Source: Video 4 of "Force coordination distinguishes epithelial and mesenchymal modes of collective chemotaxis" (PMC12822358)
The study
The authors dissect cephalic neural crest clusters from Xenopus laevis embryos, culture them on fibronectin, and compare two adhesion states, with and without the chemoattractant SDF1, looking at protrusions, contractility, adhesions and traction forces.

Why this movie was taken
It is the condition with no external cue. Left panel, labelled Mesenchymal: stage 17 clusters. Right panel, labelled Epithelial-like: stage 17 clusters overexpressing E-cadherin from injected mRNA. Membranes carry mCherry. Two confocal planes are overlaid in false colour, one at the substrate (for protrusions) and one above it (for cell bodies); white is overlap. The text gives cyan for the substrate plane and magenta for the upper plane, but in the frames cyan is mostly thin outlines and magenta broad patches, so the colours may be swapped in this file; this is unsure. The views appear to be cluster interiors. Scale bar 30 µm. Frame interval is not stated and no clock is printed.

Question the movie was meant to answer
Without a chemoattractant, what protrusive activity do cells inside the clusters show at the substrate, and does its extent or direction differ between the two conditions?

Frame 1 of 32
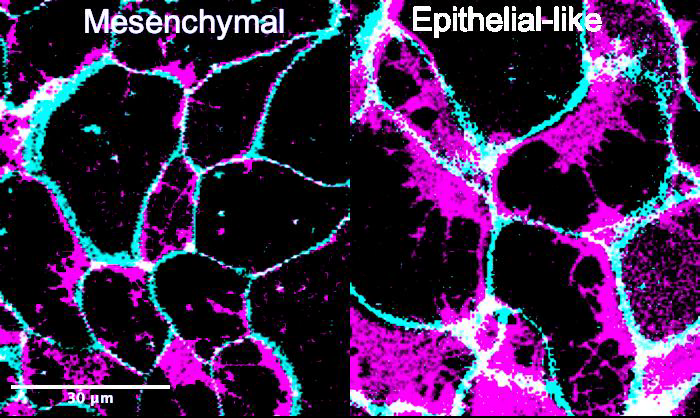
These are neural crest cells inside cohesive clusters on fibronectin, where each cell must divide its actin and adhesion machinery between gripping neighbours through cadherins and gripping the matrix through integrins. In other work, N-cadherin contacts suppress Rac1 and protrusion, so inner crest cells make only tiny, brief protrusions while large ones form at free edges [PMC2913244]; E-cadherin, acting through p120 and Rac1, reverses that polarity and lets protrusions form at contacts [PMC4552721]. With no SDF1 to bias them, the cells here reveal what adhesion state alone permits beneath the cluster.

Both clusters start with closely apposed cell bodies, their membranes tracing continuous contacts that meet at multicellular junctions. I read the broad, spiky-edged membrane sheets as substrate protrusions and the thin outlines as cell bodies higher up, though the plane assignment is inferred from their shapes. In the mesenchymal cluster, cells extend mostly small patches near contacts, covering about 6% of the area between outlines. Sheets cover about 29% in the E-cadherin-overexpressing cluster and carry finger-like extensions, some reaching 10 µm inside an outline, probably as cryptic lamellipodia crawling under a neighbour. These sheets do not all face one way, but most of their reach leans toward the same side of the field, against one smaller sheet that faces them. A single frame cannot show whether that bias lasts, whether the sheets are advancing or retracting, or whether the difference holds across clusters.

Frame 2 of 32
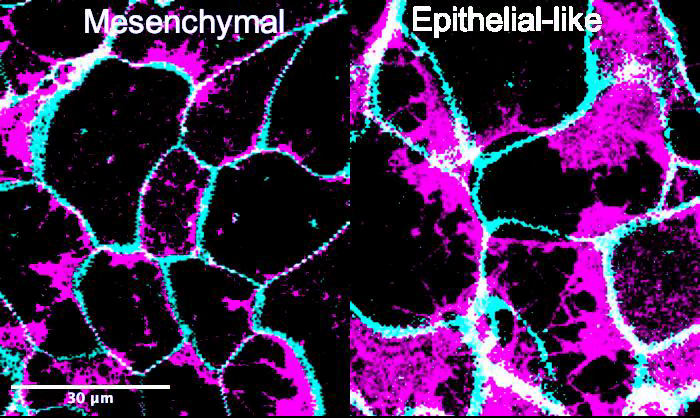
The E-cadherin-overexpressing cells push basal membrane past their contacts while the contacts hold, so the base is actively remodelled under a stable cell body. At the central cell's lower contact, the basal edge moves about 4 µm beyond the cell-body outline; at its upper contact, a basal arc with short spikes now lies about 2 µm beyond. The outlines themselves barely move. The central cell has probably spread its base under both neighbours, although neighbours withdrawing theirs would leave the same edges. Beneath the central outline, the tapered sheet rooted at the upper contact fills out into a broad lamella and the smaller facing sheet enlarges. In the cell below, sheet area nearly doubles, from about 127 to 235 µm², as a side sheet widens and branches, while a left-hand neighbour's long fingers mostly vanish. Branched, Rac-driven actin assembly probably pushes the advancing fronts, with actomyosin and adhesion release aiding withdrawal.

The mesenchymal cells also turn over protrusions: a spiky fan beyond an upper contact doubles to about 55 µm², the lower-right sheet widens, and a patch at a lower junction halves. Neighbours are kept, though the short contact between the wedge-shaped lower cell and its right-hand neighbour shortens from about 11 to 9 µm. Protrusion is restricted here but not abolished.

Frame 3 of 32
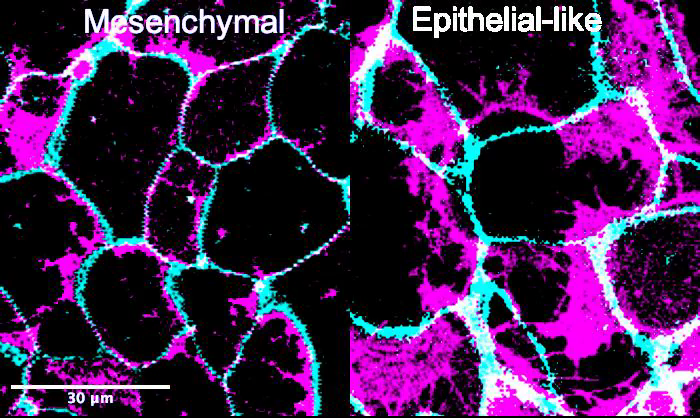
The E-cadherin-overexpressing central cell now brings its body out over the base it had spread. Its cell-body outline moves about 2.5 µm outward at the upper contact and 3.5 µm at the lower one, where it meets the basal edge and closes the gap between planes. Its projected area stays near 790 µm², so the cell is rounding, not enlarging. At the upper contact the basal arc advances too, keeping about 4 µm ahead and sending a taller fan of spikes under the cell above; because the spikes point away from the central cell, it probably owns them. Below the central outline, branching strands merge into one broad lamella, as expected if actin assembly fills in membrane between fingers. Beneath the central outline, the large sheet loses part of its front, leaving a ragged hollow, while the facing sheet extends thin fingers. Different edges of the same cell region thus behave differently, consistent with local control of protrusion.

Mesenchymal cells are not static. A sheet beside the upper-left contact grows from about 80 to 120 µm², their largest so far, while the lower-right sheet shrinks and fragments. The rounded lower-right cell moves up, and the short contact above it shortens again, to about 5–7 µm, without yet parting the two cells it joins.

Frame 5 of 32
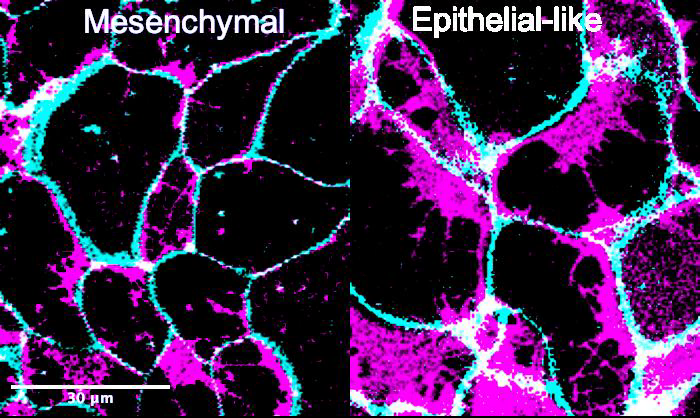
The E-cadherin-overexpressing cells trade basal area among sites while keeping the total steady. From frame 3 to 4, the lamella below the central outline persists and sheet area in that cell rises from about 252 to 284 µm². Beneath the central cell, sheets shrink from about 232 to 161 µm², with the larger one withdrawing toward its corner; the left-hand cell's sheet narrows as well. The fan beyond the upper contact spreads from about 57 to 94 µm², and its basal arc stays about 4 µm ahead of the advancing body outline. Overall cover remains near 31%, so assembly and withdrawal roughly balance across the cluster, probably through local actin assembly and adhesion release.

Mesenchymal cells appear to exchange neighbours. The contact that shortened over the previous frames is gone, and the rounded lower-right cell, now narrow and tall, has a new edge of about 9 µm with the large cell above. This T1-like step is inferred, because that cell changed shape greatly. In another epithelium, fluctuating junction lengths, partly regulated by junctional actomyosin, drive such exchanges [PMC5703647].

At frame 5 both clusters return to their frame 1 arrangement in every detail. Two separate clusters could not do this together, so the sequence has restarted, and the abrupt loss of the lamella and fan there is not a collapse.

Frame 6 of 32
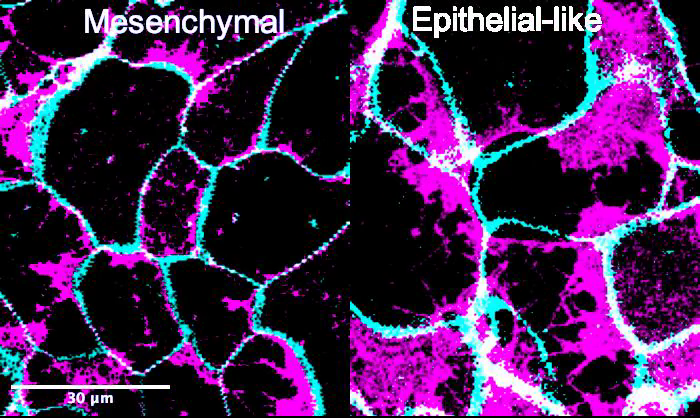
The E-cadherin-overexpressing cells show the basal spreading of frame 2 again, because this is the same moment replayed; nothing has regrown after a collapse. The second view clarifies how the central cell changes shape. Its basal edges lie beyond its outline at both the upper and lower contacts, while its body outline has hardly shifted. Bodies sliding sideways over the base would displace the two contacts in the same direction, so spreading of the base on both sides fits better. Lamellipodial growth on fibronectin, running ahead of the cortex and cadherin contacts above, could produce it. The sheet rooted at the upper contact broadens, and in the cell below a side band widens and branches around open holes.

The mesenchymal cells raise the same spiky fan beyond an upper contact and widen the lower-right sheet, while the patch near a lower junction shrinks. Most of their basal area stays free of sheets, so even these growing patches leave the two conditions far apart in extent.

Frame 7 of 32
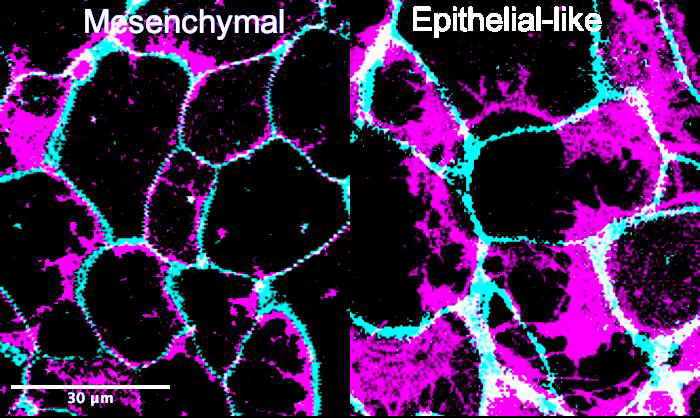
The E-cadherin-overexpressing central cell again lets its body catch up with its spread base: at the lower contact the body outline moves out to the basal edge and the planes realign. The long, narrow outline becomes rounder while its area barely changes, so the cell redistributes its body and does not grow. Forward pull from basal adhesions could draw the contacts outward, as could tension from neighbours. Below it, the strands around the holes join into a continuous lamella that extends beneath a thin neighbouring outline, probably as actin assembly fills membrane between fingers. The larger sheet beneath the central outline hollows into a scalloped front while the facing sheet sends fingers toward it.

Mesenchymal cells keep a persistent sheet beside the upper-left contact, and the fan beyond an upper contact flattens into a longer band of about the same area, so it is reshaped and not simply retracted. This moment is a replay of frame 3 in both clusters, so it adds no independent event and does not show regrowth after withdrawal.

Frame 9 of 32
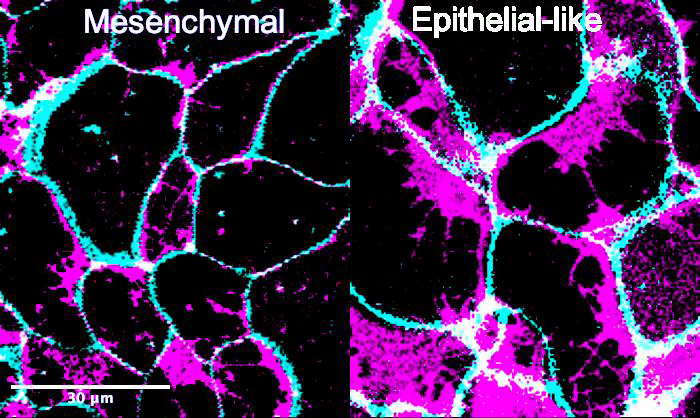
The E-cadherin-overexpressing cells maintain broad basal cover through turnover up to frame 8, which replays frame 4. The lamella below the central outline is still present and slightly larger, and the fan beyond the upper contact has spread, while the sheets beneath the central cell and the left-hand cell have narrowed. About 60% of sheet area stays in place from one timepoint to the next, so much of a lamella is held, probably by matrix adhesions, while its margins change.

Mesenchymal patches overlap their previous positions less, by about 30–40%, partly because they are small and the cells shift more. Their narrow middle cell has widened and the lower cells have rearranged, so weak basal protrusion coexists with mobile contacts.

Frame 9 returns both clusters to the arrangement of frames 1 and 5. The lamella's apparent shrinkage to a band, and the fan's disappearance, are the restart of a four-frame loop. Cyclic contractility could recur within one cluster but would not synchronise two in the same detail.

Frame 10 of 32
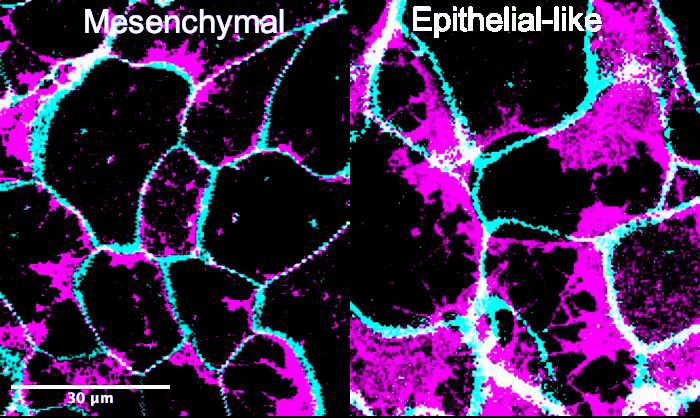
The E-cadherin-overexpressing cells expand their basal sheets while neighbours stay joined. Below the central outline, the band along one contact thickens and branches around open holes, and thin strands enter from the opposite side, probably through actin assembly at several contact-based adhesions. The sheet rooted at the central cell's upper contact broadens, the facing sheet swells, and the left-hand cell loses its long fingers. As sites gain and lose area independently, the lean of the sheets toward one side of the field weakens, which suggests chance local activity more than a persistent cluster axis. Along the central cell's lower contact, the basal edge again runs ahead of the outline in the other plane, leaving the contact slanted.

The mesenchymal cells also protrude, with a spiky fan beyond an upper contact and a wider lower-right sheet, but most of their basal area stays clear.

Both clusters repeat the changes of frames 2 and 6 in every detail, so this is a third showing of one event and does not count as further evidence.

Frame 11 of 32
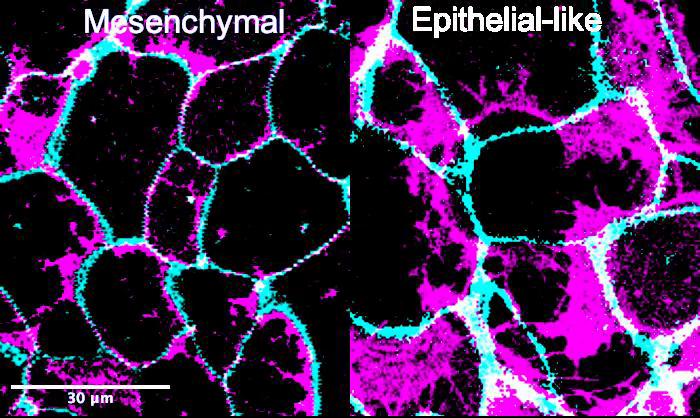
The E-cadherin-overexpressing cells consolidate one basal sheet while hollowing out another, so adjacent protrusions are controlled locally. Below the central outline, branching strands merge into a continuous lamella, probably as actin assembly fills in the membrane between them. Under the central outline, the sheet rooted at the upper contact retreats to a scalloped edge while the facing sheet sends out fingers. A spiky fan rises from a basal arc about 4 µm beyond the upper contact. Its spikes point away from the central cell, so that cell is probably reaching under its neighbour. By the same logic, the sheets beneath the central outline may belong to the neighbours at the contacts where they are rooted, but a membrane label common to all cells cannot show ownership. At the lower contact, the cell body has come out to its basal edge, so a slanted contact can straighten without opening.

Mesenchymal cells round their outlines, and the fan beyond an upper contact flattens into a band; their sheet beside the upper-left contact enlarges. This repeats frames 3 and 7 and is a replay.

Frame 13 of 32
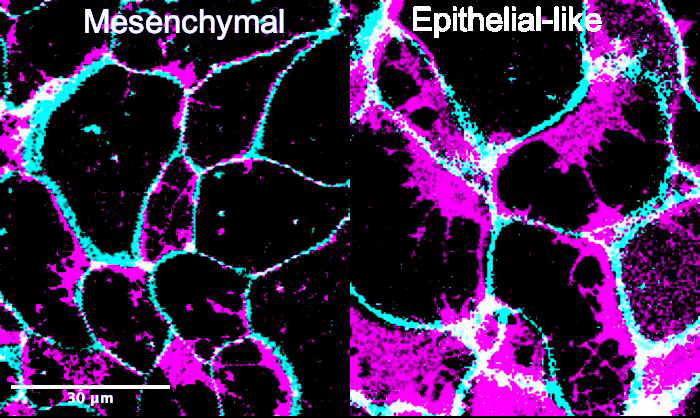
Within one pass of the loop, from frame 11 to 12, the E-cadherin-overexpressing cells sustain one basal lamella while shrinking another. Below the central outline, the lamella stays broad and strands beside the upper contact thicken into a band, probably through continued actin assembly on persistent matrix adhesions. Under the central outline, the sheet rooted at the upper contact withdraws toward its corner while the facing sheet keeps its fingers. The offset fan spreads and the left-hand cell's sheet narrows, so gains and losses offset each other and no direction dominates.

Mesenchymal cells rearrange their lower contacts. The short contact between the wedge-shaped cell and its right-hand neighbour, which had been shortening, is lost, and a narrow cell with a basal band near its top now touches the large cell above. This is probably a neighbour exchange, so low protrusion does not mean rigid cells. The fan beyond an upper contact has also broadened into a sheet, while the left-hand patch shrinks.

Frame 13 brings back the arrangement of frames 1, 5 and 9 in both clusters, so it is the restart, and the vanished fan and shrunken lamella are not cell behaviour.

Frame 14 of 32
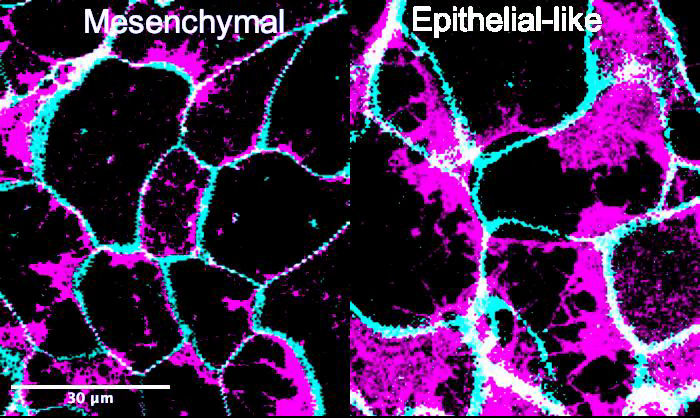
The E-cadherin-overexpressing central cell widens at its base relative to its upper outline, so its contacts lean outward on both sides while staying closed. The movement is basal at both contacts: the edge at the substrate moves about 3–4 µm outward past an outline that stays nearly in place once the slight shift of the whole field is allowed for. Narrowing of the cell body is therefore not needed; spreading on fibronectin beneath both neighbours is the simpler reading, unless the neighbours' own bases retreat.

The sheet rooted at its upper contact broadens and the facing sheet swells, but the thread between them thins, so they approach without merging. In the cell below, the band thickens and branches around open holes while strands enter from the opposite contact, probably through local actin assembly.

Mesenchymal cells raise a fan beyond an upper contact and widen the lower-right sheet, leaving most of their base clear. This is the same moment as frames 2, 6 and 10, so it is a replay and not independent confirmation.

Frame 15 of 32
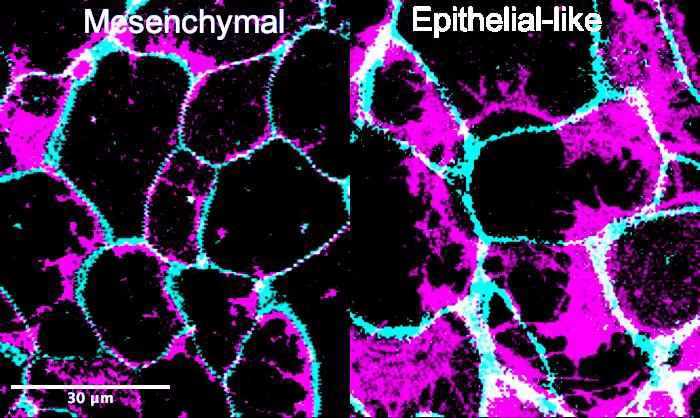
The central E-cadherin-overexpressing cell rounds above its base. Its cell-body outline moves outward at both the upper and lower contacts, which a simple sideways shift would not do, yet its projected area stays near 790 µm², so an elongated cell is redistributing its body. At the lower contact the basal edge stays nearly still and the body outline comes out to meet it, closing the split. At the upper contact the basal arc also advances, and its lead grows from about 2 to 4 µm. The base thus moves first and the body follows. Pull from basal adhesions could cause this, as could relaxing cortical tension or neighbours pulling through cadherin contacts.

Below it, strands around the holes merge into a broad lamella that runs beneath the thin neighbouring outline, probably by actin-driven filling between fingers. Under the central cell, the larger sheet scallops while the facing sheet sends out fingers, and the gap between them remains.

Mesenchymal cells round up, and a left-hand sheet enlarges to about 120 µm² beside its contact, but most bases stay clear. The arrangement is that of frames 3, 7 and 11, so this is a replay. Protrusion is more extensive with E-cadherin, and its directions are mixed.

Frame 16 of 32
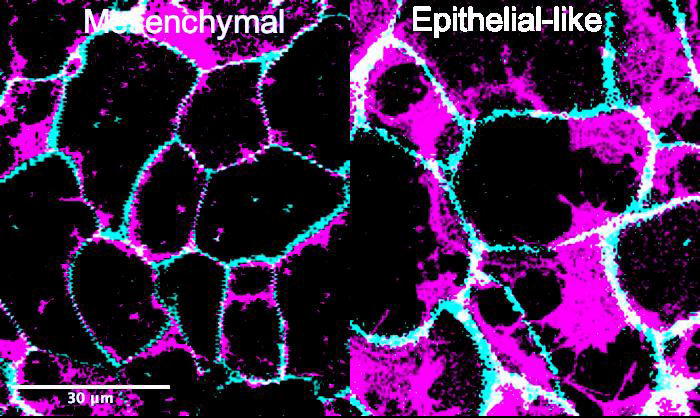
The mesenchymal cells appear to exchange neighbours while keeping their contacts closed. The wedge-shaped cell and its right-hand neighbour shared a contact that shortened from about 11 to 9 to 5–7 µm over the preceding three timepoints and is now gone; in its place the lower-right cell, narrowed and lengthened upward, shares an edge of about 9 µm with the large cell above. Shortening of one contact followed by growth of another across it is the signature of a T1 rearrangement, probably driven by actomyosin on the old contact while cadherins reassemble along the new one. The four-cell meeting point itself is not seen and the lower-right cell changed shape strongly, so its identity is inferred. Basal membrane forms a band across this cell, and a patch lies along the contact to its upper right, but most bases stay clear.

The E-cadherin-overexpressing central cell's body moves outward again at its upper contact, but the basal arc there advances as well and keeps about 4 µm ahead. Below it, the broad lamella persists; the sheet beneath its upper contact withdraws toward a corner, widening the gap to the facing sheet. Directions are mixed. This is the same moment as frames 4, 8 and 12, so it is a replay.

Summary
Neural crest cells divide their machinery between cadherin contacts with neighbours and adhesions to fibronectin. Here both clusters stay joined while their bases remodel. The file holds only four timepoints, shown eight times over its 32 frames; every abrupt loss of sheets at frames 5, 9 and 13 is a restart. The interval is unknown.

In frames 1–4, E-cadherin-overexpressing cells trade basal area between sites while total cover stays near 30%. In the cell below the central one, sheets grow from about 127 to 284 µm², as a side sheet branches around holes (2) and fills into a lamella (3–4). Sheets beneath the central cell expand, then shrink, and the left-hand cell's sheet declines while a fan spreads beyond the upper contact. The central cell's base spreads past both contacts (2) and its body follows, rounding up (3). Actin assembly, withdrawal and local adhesion release probably explain this. Mesenchymal cells keep mostly small patches, with a few larger sheets of 80–120 µm², yet change shape and probably exchange neighbours (3–4).

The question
Partly answered. Without a chemoattractant, both conditions protrude inside the cluster, but sheets cover about 29–33% of the area between outlines with E-cadherin and 6–8% in the mesenchymal cluster, and reach up to about 10 µm from a contact against 6–8 µm. In direction, the E-cadherin sheets lean toward one side at first, but this fades over four timepoints (mean vector length 0.52 to 0.14); the mesenchymal patches show weak alignment (0.16–0.35). Measured the same way, the epithelial-like cluster in the companion SDF1 movie stays aligned (0.5–0.7). These cells therefore show no sustained common direction. That fits earlier work in which E-cadherin moves protrusion and Rac1 activity to contacts [PMC4552721]. The answer rests on one field per condition and four timepoints. In the SDF1 movie, spiky sheets carry the colour the text gives to the substrate, which supports reading the sheets here as basal with the colours swapped. The movie cannot show how E-cadherin causes the difference.

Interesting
1. Two sheets beneath the central E-cadherin cell face each other but never merge (1–4). They may be cryptic lamellipodia of two neighbours with local repulsion between them, or belong to one cell. Confidence: moderate for the gap, low for the cause. Mosaic membrane colours and Rac biosensors would test ownership and local inhibition.

2. The central cell's base leads and its body follows: basal edges move 3–4 µm past both contacts (1–2), then the outline catches up below while a basal arc keeps about 4 µm ahead above (3–4). Basal traction may draw the contacts outward. Confidence: moderate for the order, low for the cause. Fast z-stacks with traction and myosin imaging, and contact ablation, would distinguish traction from neighbour pulling.

3. Low-protrusion mesenchymal cells probably exchange neighbours: one contact shortens from about 11 to 5–7 µm (1–3), then a 9 µm edge replaces it (4), perhaps through junctional contractility. Confidence: moderate, because the crossing itself is unseen. Shorter intervals, nuclear tracking and mild myosin inhibition would test it.

